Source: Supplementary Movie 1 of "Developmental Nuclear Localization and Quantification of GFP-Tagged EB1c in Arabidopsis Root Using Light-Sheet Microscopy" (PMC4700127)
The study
The authors express END BINDING protein 1c (EB1c), a plant microtubule plus-end protein, fused to GFP under its own promoter in Arabidopsis thaliana (Columbia). They examine where it is and how much there is in different tissues and developmental zones of the root apex. Earlier work described EB1c on the microtubules of dividing cells and in nuclei of interphase meristem cells.

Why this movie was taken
It is the overview time-lapse of a 2-day-old seedling root, mounted vertically in Phytagel-solidified medium inside the light-sheet microscope. Single panel; green is EB1c-GFP, the only marker. Z-stacks were taken every 2 min for 5 h with a 20x objective; the printed clock runs from 0.0 to 5.0 h. Scale bar 50 µm. Whether each frame is a projection or a single plane is not stated. Playback is 14 frames per second.

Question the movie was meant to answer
Does the root grow under these imaging conditions, and where and how brightly does EB1c-GFP appear in it over time?

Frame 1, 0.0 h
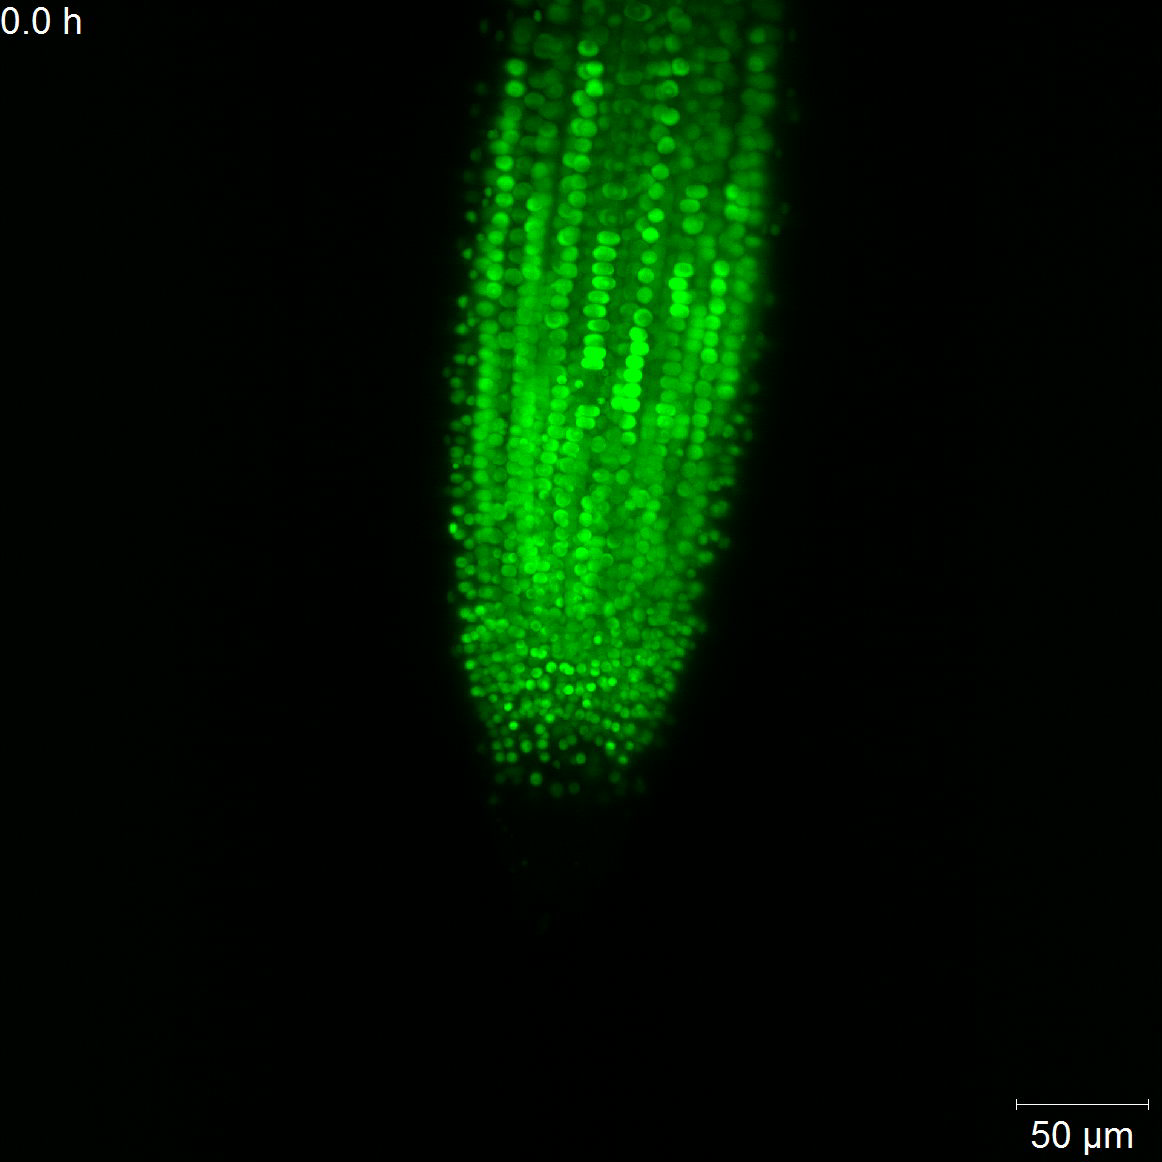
The Arabidopsis root apex grows by making cells in its meristem and then elongating them farther from the tip. Divisions stack the cells into long files, while a root cap covers the front and flanks and sheds its oldest cells. EB1c belongs to the EB1 family, which binds growing microtubule plus ends. Unlike its relatives it carries a nuclear localisation signal, so between divisions it is stored in the nucleus, and it reaches spindle and phragmoplast microtubules once the nuclear envelope breaks down. With its own promoter driving the fusion, brightness roughly reports how much EB1c each cell holds, though depth also dims it. The experiment asks whether the root keeps growing and whether this pattern holds.

At the start, nearly all the resolved EB1c-GFP sits in round nuclei, so most cells are in interphase; any spindles or phragmoplasts are too faint to pick out beside them in this one view. Closely stacked nuclei trace files of short cells, as expected of a meristem. Some neighbouring runs are much brighter than others, probably reflecting cell type or shared lineage. Small scattered nuclei over the flanks probably belong to lateral root cap. Signal fades across the last nuclei and is almost absent from the roughly 50 µm beyond, presumably differentiated columella that has stopped dividing. Growth cannot be judged yet.

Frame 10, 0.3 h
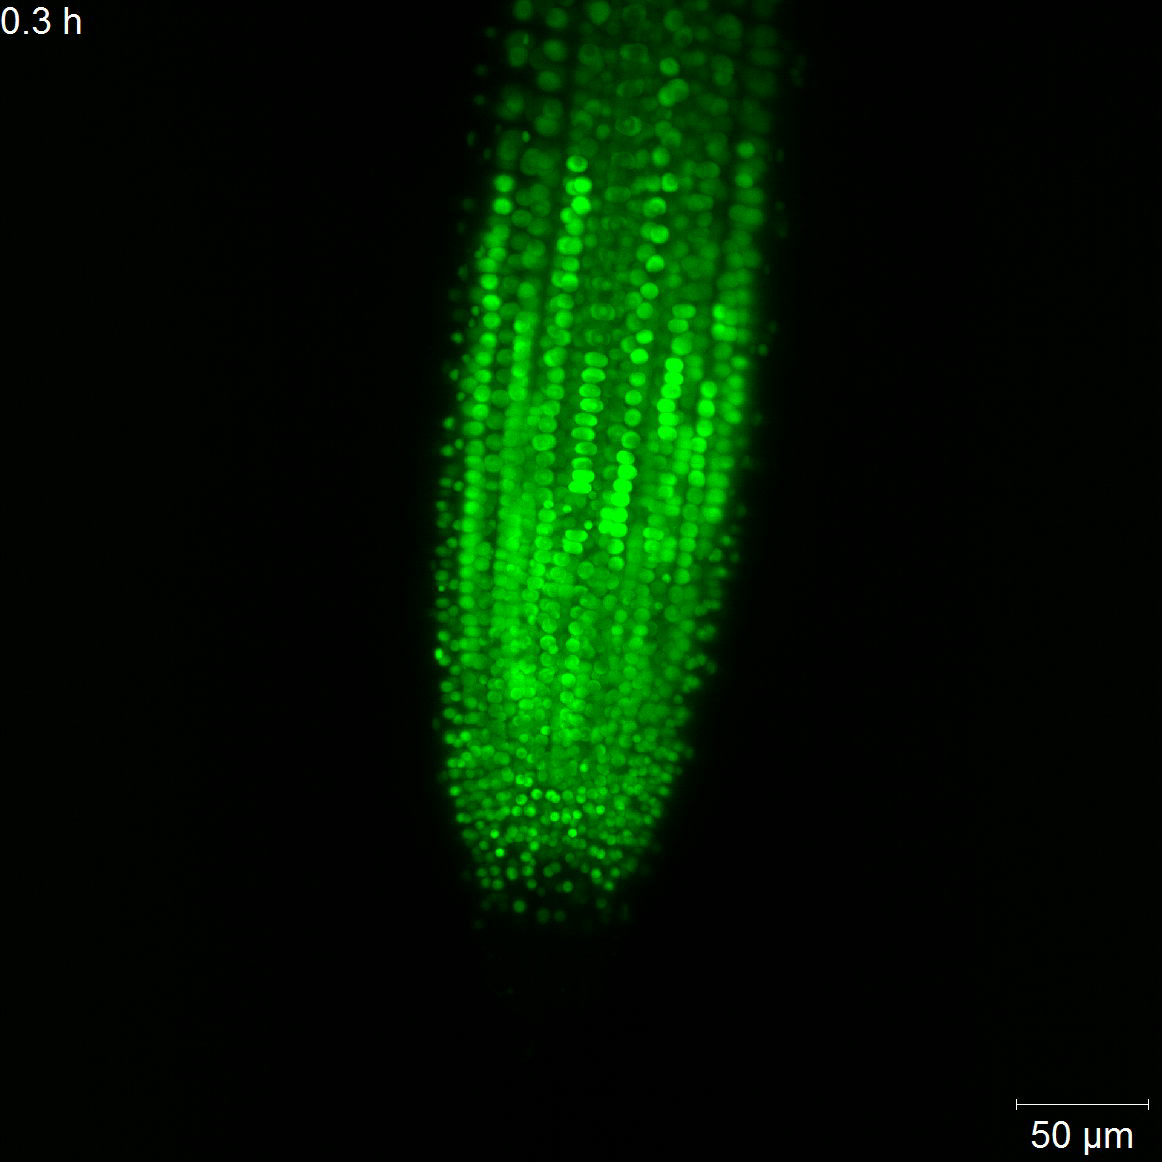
The root is growing: over 18 minutes its apex advances steadily along its own axis by about 48 µm, roughly 160 µm/h and plausible for a young Arabidopsis root. The bright runs of nuclei can be followed individually and travel almost as far as the tip. Between proximal meristem nuclei and the cap, spacing increases by only about 4 µm, or 1–2%, so the meristem itself expands slowly. Most of the advance must come from farther back, probably from rapidly elongating cells outside the field that push the apex forward. Drift could add to the motion.

That advance brings more proximal cells into view. Their nuclei are larger, dimmer and more widely spaced, with EB1c-GFP forming rings in some, perhaps because the nucleolus excludes it. These cells are probably leaving the division zone, lowering EB1c as they enlarge. The rearmost nuclei brighten by about 15% as they move farther into the field, so part of their dimness is probably weaker illumination. The same mid-field meristem nuclei stay bright, with no obvious EB1c loss during imaging so far.

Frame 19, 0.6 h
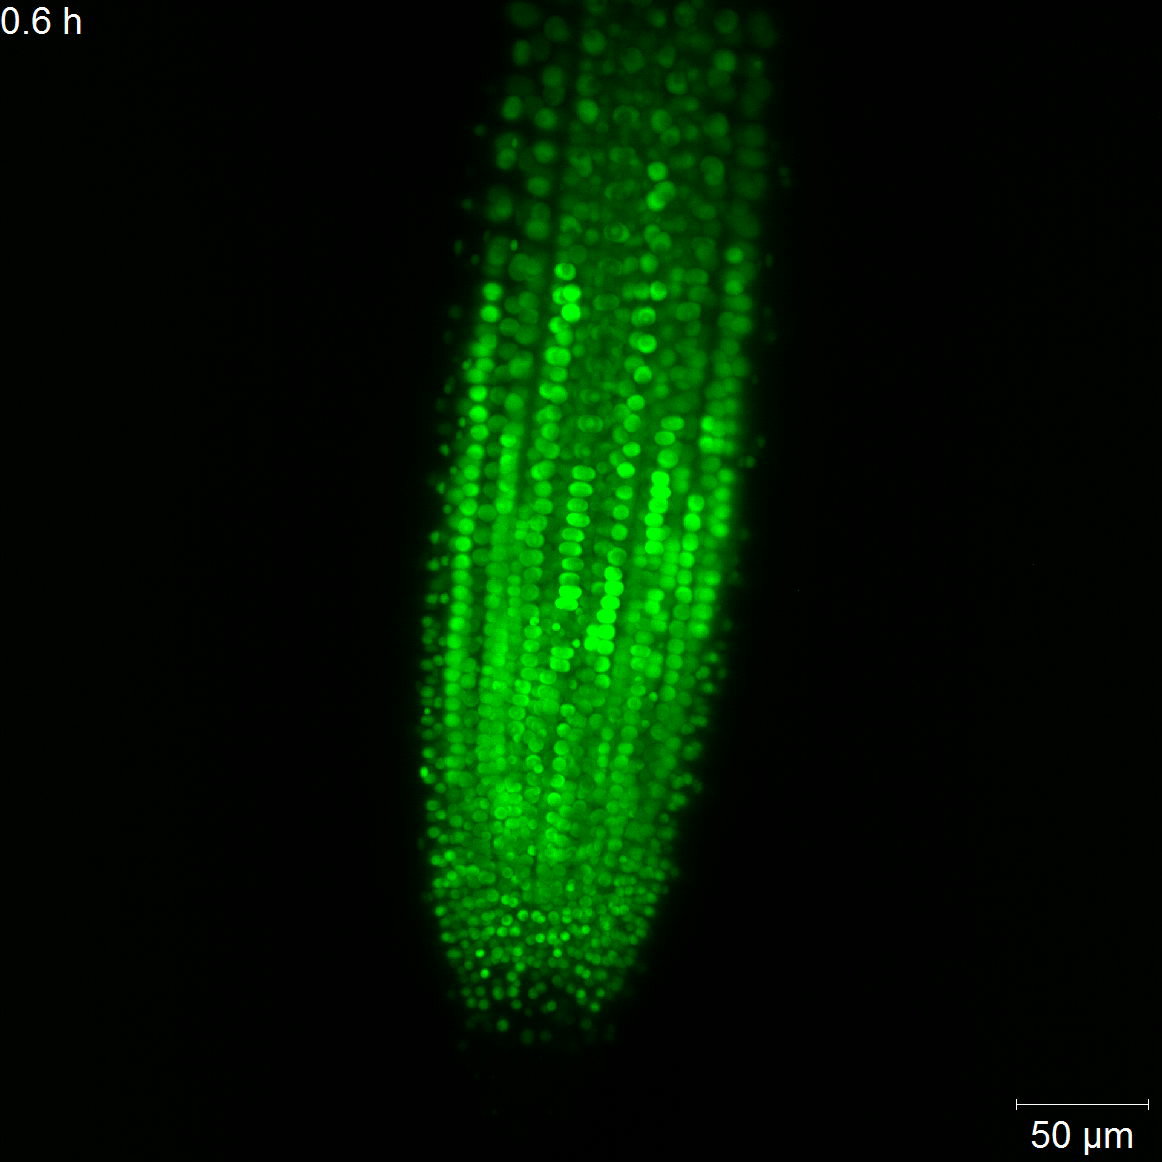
Meristem cells are dividing while the root grows. In a file near one flank, a round nucleus that had held its EB1c-GFP steadily loses nearly all of it within one two-minute step at the end of this interval, while its neighbours stay bright. A change that abrupt and confined to one cell fits nuclear envelope breakdown, which would release EB1c to the forming spindle. In the next file, two small, closely stacked nuclei brighten together, as expected of sisters refilling with EB1c after division.

The apex advances about 45 µm in 18 minutes, near 150 µm/h, only slightly slower than before and without bending. Nuclei in the distal half of the meristem move almost exactly with the cap, while those at the proximal end of the bright runs lag by a few micrometres. Cells are therefore expanding mainly in the proximal half, by about 3%, and most of the thrust still comes from farther back.

In the outer files just entering view, dim, large nuclei lie about 17 µm apart, versus 5–6 µm in a bright meristem run, supporting the idea that these cells are leaving the division zone. In other roots, such enlargement often accompanies endoreduplication.

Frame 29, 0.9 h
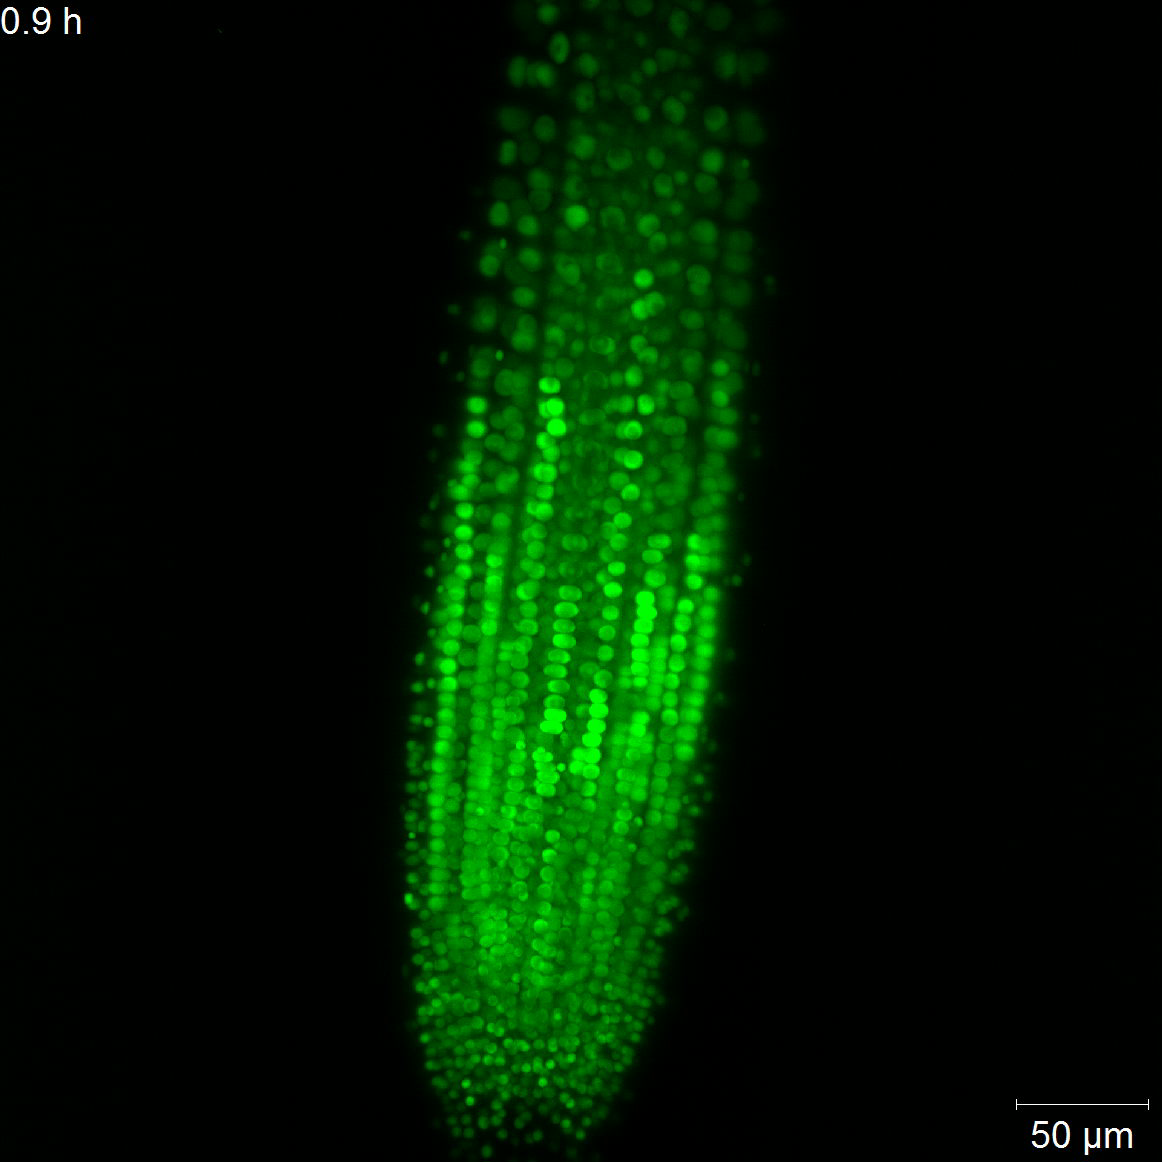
The root keeps growing at nearly the same rate: cap and distal meristem nuclei advance about 48 µm in 20 minutes, around 145 µm/h. The foremost cap, with its faint columella, has now grown out of the field, so the advance has to be read from tracked nuclei. Those nuclei reveal a gradient of cell expansion: the proximal ends of the bright runs travel about 43 µm and the rearmost cells about 38 µm. Cells behind the runs stretch by about 5–6%, against 3% along them and about 1% toward the cap. Roughly 80% of the thrust still originates beyond the view.

Division continues meanwhile. The cell that lost its nuclear signal now holds only a faint haze between its neighbours, at times elongated along the file, which is probably EB1c on a spindle. In a bright file, two flattened nuclei appear in a previously dark gap and brighten over about 12 minutes, probably sisters taking EB1c back in.

The bright runs retain strong EB1c-GFP. Nuclei near the leading edge of the field dim by 10–15% while mid-field ones hold steady, so growth is probably carrying them into weaker illumination rather than bleaching them.

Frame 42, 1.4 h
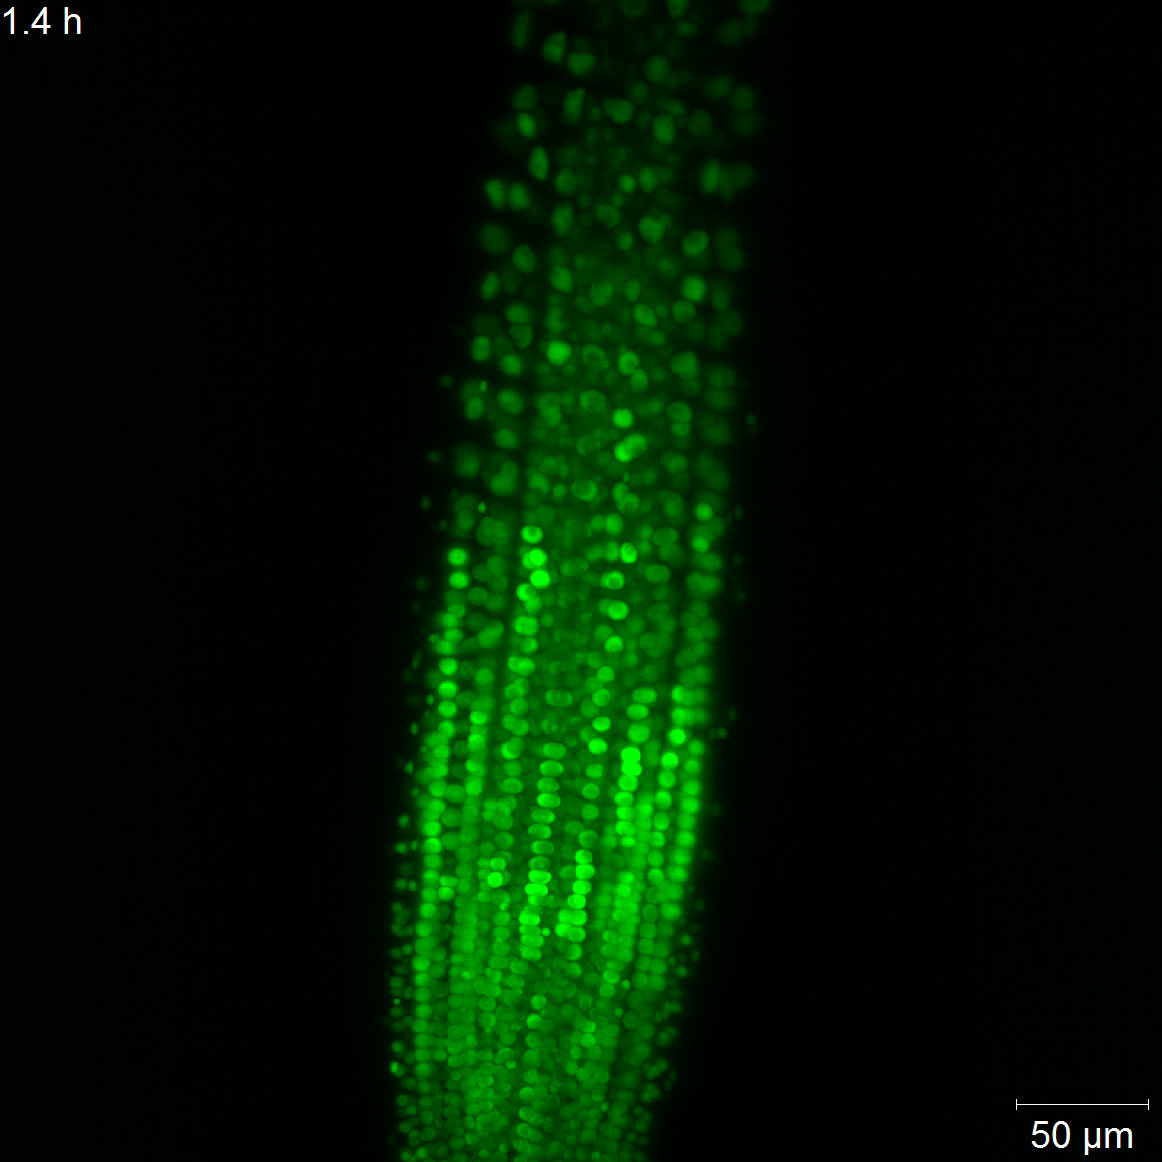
A meristem cell is building its new wall while the root elongates. About 22 minutes after its nucleus emptied, a compact EB1c-GFP spot forms at mid-cell, then spreads within about four minutes into a thin line across the file and fades. That is how a phragmoplast behaves as it grows from the cell centre to the side walls, with EB1c probably on its microtubule plus ends. Elsewhere in the meristem, closely stacked pairs of nuclei rise from darkness within 6–10 minutes, first flat, then rounder. They are probably sister nuclei recovering EB1c, although a sister's brightness also depends on its depth.

Distal meristem nuclei advance about 61 µm in 26 minutes, near 140 µm/h, close to the earlier pace. Nuclei at the proximal ends of the bright runs advance about 57 µm, those farther back about 51 µm, and the rearmost about 43–46 µm. Cells therefore lengthen by about 9% proximal to the bright runs, 4% along them and 2–3% distally. Some 30% of the advance is now generated in view, because more expanding tissue has entered.

There, nuclei are dim, widely spaced and sometimes oval, probably in cells enlarging after leaving the division zone. The bright-to-dim boundary still moves with the same nuclei.

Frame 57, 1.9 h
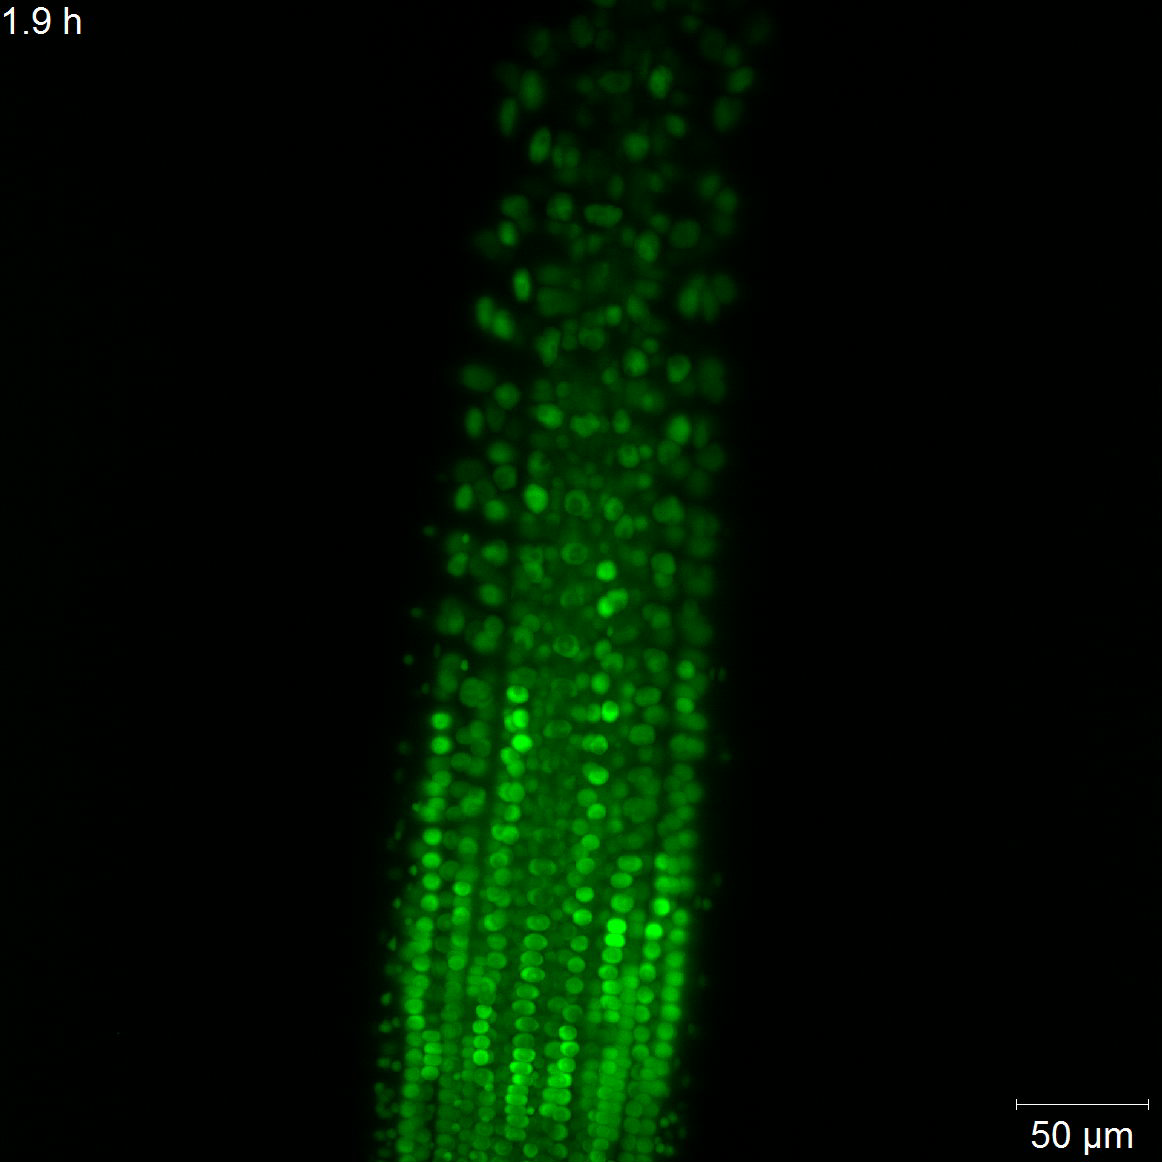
The field now reaches cells starting rapid elongation. Bright distal meristem nuclei advance about 66 µm in half an hour, near 130 µm/h, while the rearmost trackable nuclei advance only 34–37 µm. Over 40% of the displacement arises in view, weakening drift as its main cause. Cells lengthen by about 4–6% along the bright runs, 8–13% proximal to them and roughly 20% at the rear. That last figure, near 40% per hour, matches peak elongation rates in other Arabidopsis roots (PMC10671601). Several outer-file nuclei there become more oval along the root axis, probably reshaped as their cells and cytoskeleton elongate. They stay dim but visible, so EB1c-GFP persists after cells leave the division zone.

In the meristem, the dividing cell completes its cycle: two flat nuclei about 6 µm apart refill with EB1c-GFP on either side of the former phragmoplast, about an hour after the parent nucleus emptied. Just proximal in that file, three neighbouring nuclei each go dark within one or two time steps of one another's turn, over about 14 minutes in all. Neighbours in a file probably share ancestry and so reach mitosis close together. The bright-to-dim boundary still rides with the same nuclei.

